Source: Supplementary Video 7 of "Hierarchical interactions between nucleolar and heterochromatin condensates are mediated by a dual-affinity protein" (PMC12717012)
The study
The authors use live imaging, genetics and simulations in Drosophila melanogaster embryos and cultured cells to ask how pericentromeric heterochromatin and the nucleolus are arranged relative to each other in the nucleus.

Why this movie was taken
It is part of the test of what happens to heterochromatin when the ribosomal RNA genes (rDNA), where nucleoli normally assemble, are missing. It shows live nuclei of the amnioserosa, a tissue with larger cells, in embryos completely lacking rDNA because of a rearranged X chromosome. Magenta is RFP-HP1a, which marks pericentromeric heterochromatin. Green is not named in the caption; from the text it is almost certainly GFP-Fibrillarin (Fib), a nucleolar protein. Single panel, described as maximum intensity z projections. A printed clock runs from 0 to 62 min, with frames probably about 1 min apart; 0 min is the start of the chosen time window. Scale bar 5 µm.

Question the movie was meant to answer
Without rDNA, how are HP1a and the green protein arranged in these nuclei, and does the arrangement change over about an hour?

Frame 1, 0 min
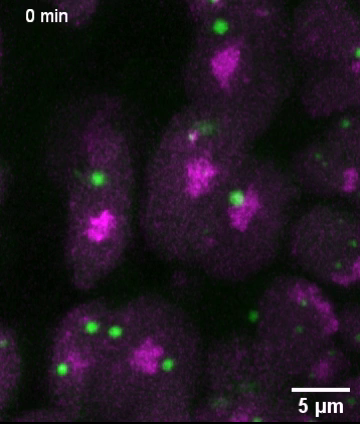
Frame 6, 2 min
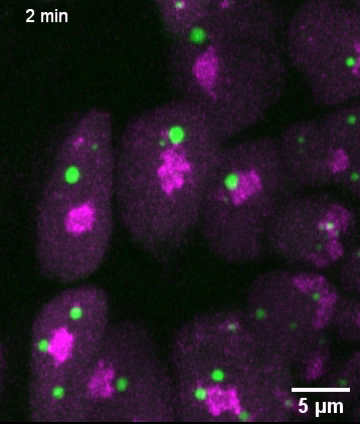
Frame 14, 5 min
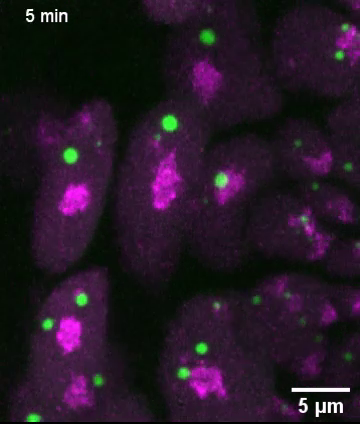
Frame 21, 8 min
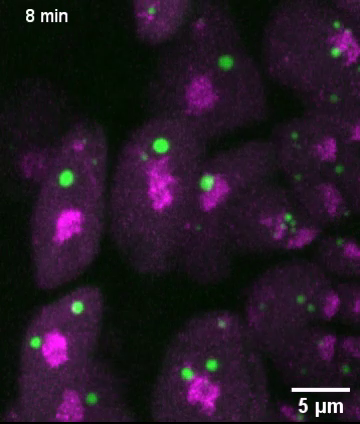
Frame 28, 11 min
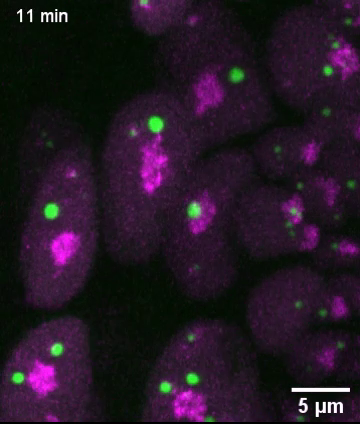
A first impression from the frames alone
Fibrillarin droplets circle heterochromatin with a persistent sense that differs between nuclei. The droplet bearings drift consistently instead of wandering. In the elongated nucleus the large droplet goes from one end of HP1a, along its flank, to the far side, roughly 200° counter-clockwise in the projection. Both droplets of the nucleus below turn counter-clockwise by a similar order. In the nucleus above the central one the sequence is reread here as one clockwise orbit: beyond HP1a at 0 min, beside it at 16 min, overlapping at 22 min, on the opposite edge at 24 min, and on the other flank from 29 min. This is most of a revolution, and the earlier note called it a crossing. The central nucleus turns more modestly, also clockwise. Nuclei beside the central one and at the bottom show little net turning. Persistent turning suggests a directed torque on nuclei, perhaps from microtubules or motors during cell reshaping, or a steady roll as the tissue deforms. A minor HP1a focus that held its place above the central nucleus argues against a purely rigid turn there. Handedness in a projection may be misleading.

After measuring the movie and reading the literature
Some fly nuclei turn their contents half around
In one fly embryo lacking ribosomal RNA genes, the droplets in 3 of 6 readable large nuclei swung about half a turn around the heterochromatin within an hour, and in the clearest of them two droplets turned in step, as they would if the inside of the nucleus rotated rather than the droplets orbiting.

The decisive tests cannot be run here: there are no z stacks, no envelope or microtubule marker, and no +rDNA amnioserosa movie. The one comparable movie went against the claim: 0 of 3 trackable nuclei turned far, two of them over 74 minutes. What follows concerns one embryo.

Without ribosomal RNA genes, Fibrillarin forms round droplets apart from heterochromatin, and these mark how the nuclear interior is oriented. Across 63 distinct images, 3 of 6 readable nuclei show a large change. In the elongated nucleus the droplet's bearing moves 200 degrees counter-clockwise, with a five-minute edge gap. In the nucleus below, two droplets turn 213 and 212 degrees while staying 104 +/- 19 degrees apart, one matched across an edge gap. In the nucleus above the central one, the droplet passes across the heterochromatin, so its path is not a clean orbit. The central, bottom and top nuclei show little net turning; the claimed clockwise turn of the central nucleus, about 40 degrees, is not established.

Droplets locked together in one nucleus suggest that its interior turns as a body. The elongated nucleus supports this only in part: its satellite foci turn the same way by about 100 degrees, but the droplet first gained about 70 degrees on them. For the upper nucleus a rigid roll is possible through the crossing but does not fit the whole hour. The authors confirm that Fibrillarin-HP1a overlap in this video is a matter of depth. The elongated outline kept its axis while its contents turned, but it is cropped.

Tissue motion is too small to be the whole cause in the plane: lines between nuclei change by -44 to +22 degrees. All four lines from the upper nucleus do turn in its own clockwise sense, so tissue motion may contribute, and local rolling is untested.

A persistent sense is suggestive, not shown. Uncorrected p values are 0.004 to 0.062 depending on step length; after correction for seven tracks none survives at 8 or 10 minutes. Slow random turning remains possible, and no torque was measured.

The source text, Figs 2 and 4, Extended Data Figs 2 and 3 and the review file do not mention turning in what I read; Fig. 2f shows a nucleus that does not turn. The nearest paper opened describes amnioserosa cells rotating early in elongation, and their microtubule bundles, not turning nuclei. Nuclear rotation itself is known elsewhere, from memory. What is left is a modest new example, and a caution for reading droplet positions from projections.

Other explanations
1. Droplets orbit still heterochromatin: offset change in the elongated nucleus and poor rigidity above favour it; the locked pair below argues against. About 15%.
2. Tissue rotation or tilt. As a common rotation it fails: the 10 lines joining five nuclei changed by -44 to +22 deg, far below 200, and the two left nuclei turned against their mutual line (-1 deg). But the three lines of the upper nucleus to the other large nuclei besides its own centre (to elongated, below, central: -23, -20, -44 deg; to bottom -30) all turned clockwise, its own sense, and elongated-central (+10) and elongated-bottom (+14) turned in the elongated nucleus's sense. So local tissue motion may add some tens of degrees; local out-of-plane roll cannot be tested. About 15% as the main cause.
3. Random wandering, with turning nuclei chosen afterwards: cannot be excluded. Corrected tests fail at 8- and 10-min steps. About 35% for the persistence claim, separate from the list above since wandering can be a whole-nucleus turn.
4. Tracking artefact (edge gaps, identity exchange in the nucleus below): about 10%; the displacement is visible by eye.

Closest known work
Nearest opened: PMC11234378 (passages). Same tissue; spindle-shaped cells with microtubule bundles, and it cites Pope and Harris 2008 for columnar cells rotating their long axes 90 deg into the tissue plane. It reports no turning of nuclear contents in the passages read. Left as new: an amnioserosa nuclear interior turning about 200 deg in an hour.
PMC12717012 (source, opened): same movie; turning not mentioned.
PMC9574642 (opened by keyword): only cites Pope and Harris.
Recalled, not found or opened: dynein- and actomyosin-driven nuclear rotation in cultured cells; microtubule-driven rotation in Drosophila germ cells (Christophorou 2015). These make nuclear rotation a known kind.

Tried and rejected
The central nucleus's first track slipped onto a satellite and was redone. Droplet 1 of the nucleus below was lost by the tracker after 16 min and hand-paired from peak lists. The -322 deg value is rejected as an in-plane angle. The nucleus right of centre and movie 9's 'up' nucleus (9% hits) are rejected. Outline segmentation worked only for parts: merged neighbours or tiny fragments made it unusable for the central nucleus before 38 min and for several upper-nucleus frames. The fixed minor focus does not decide against rigid turning without z. My earlier draft said neighbour lines change only 6-30 deg; the full set reaches -44 and partly agrees in sense, so that was corrected. All ten searches used; none returned amnioserosa nuclear rotation.

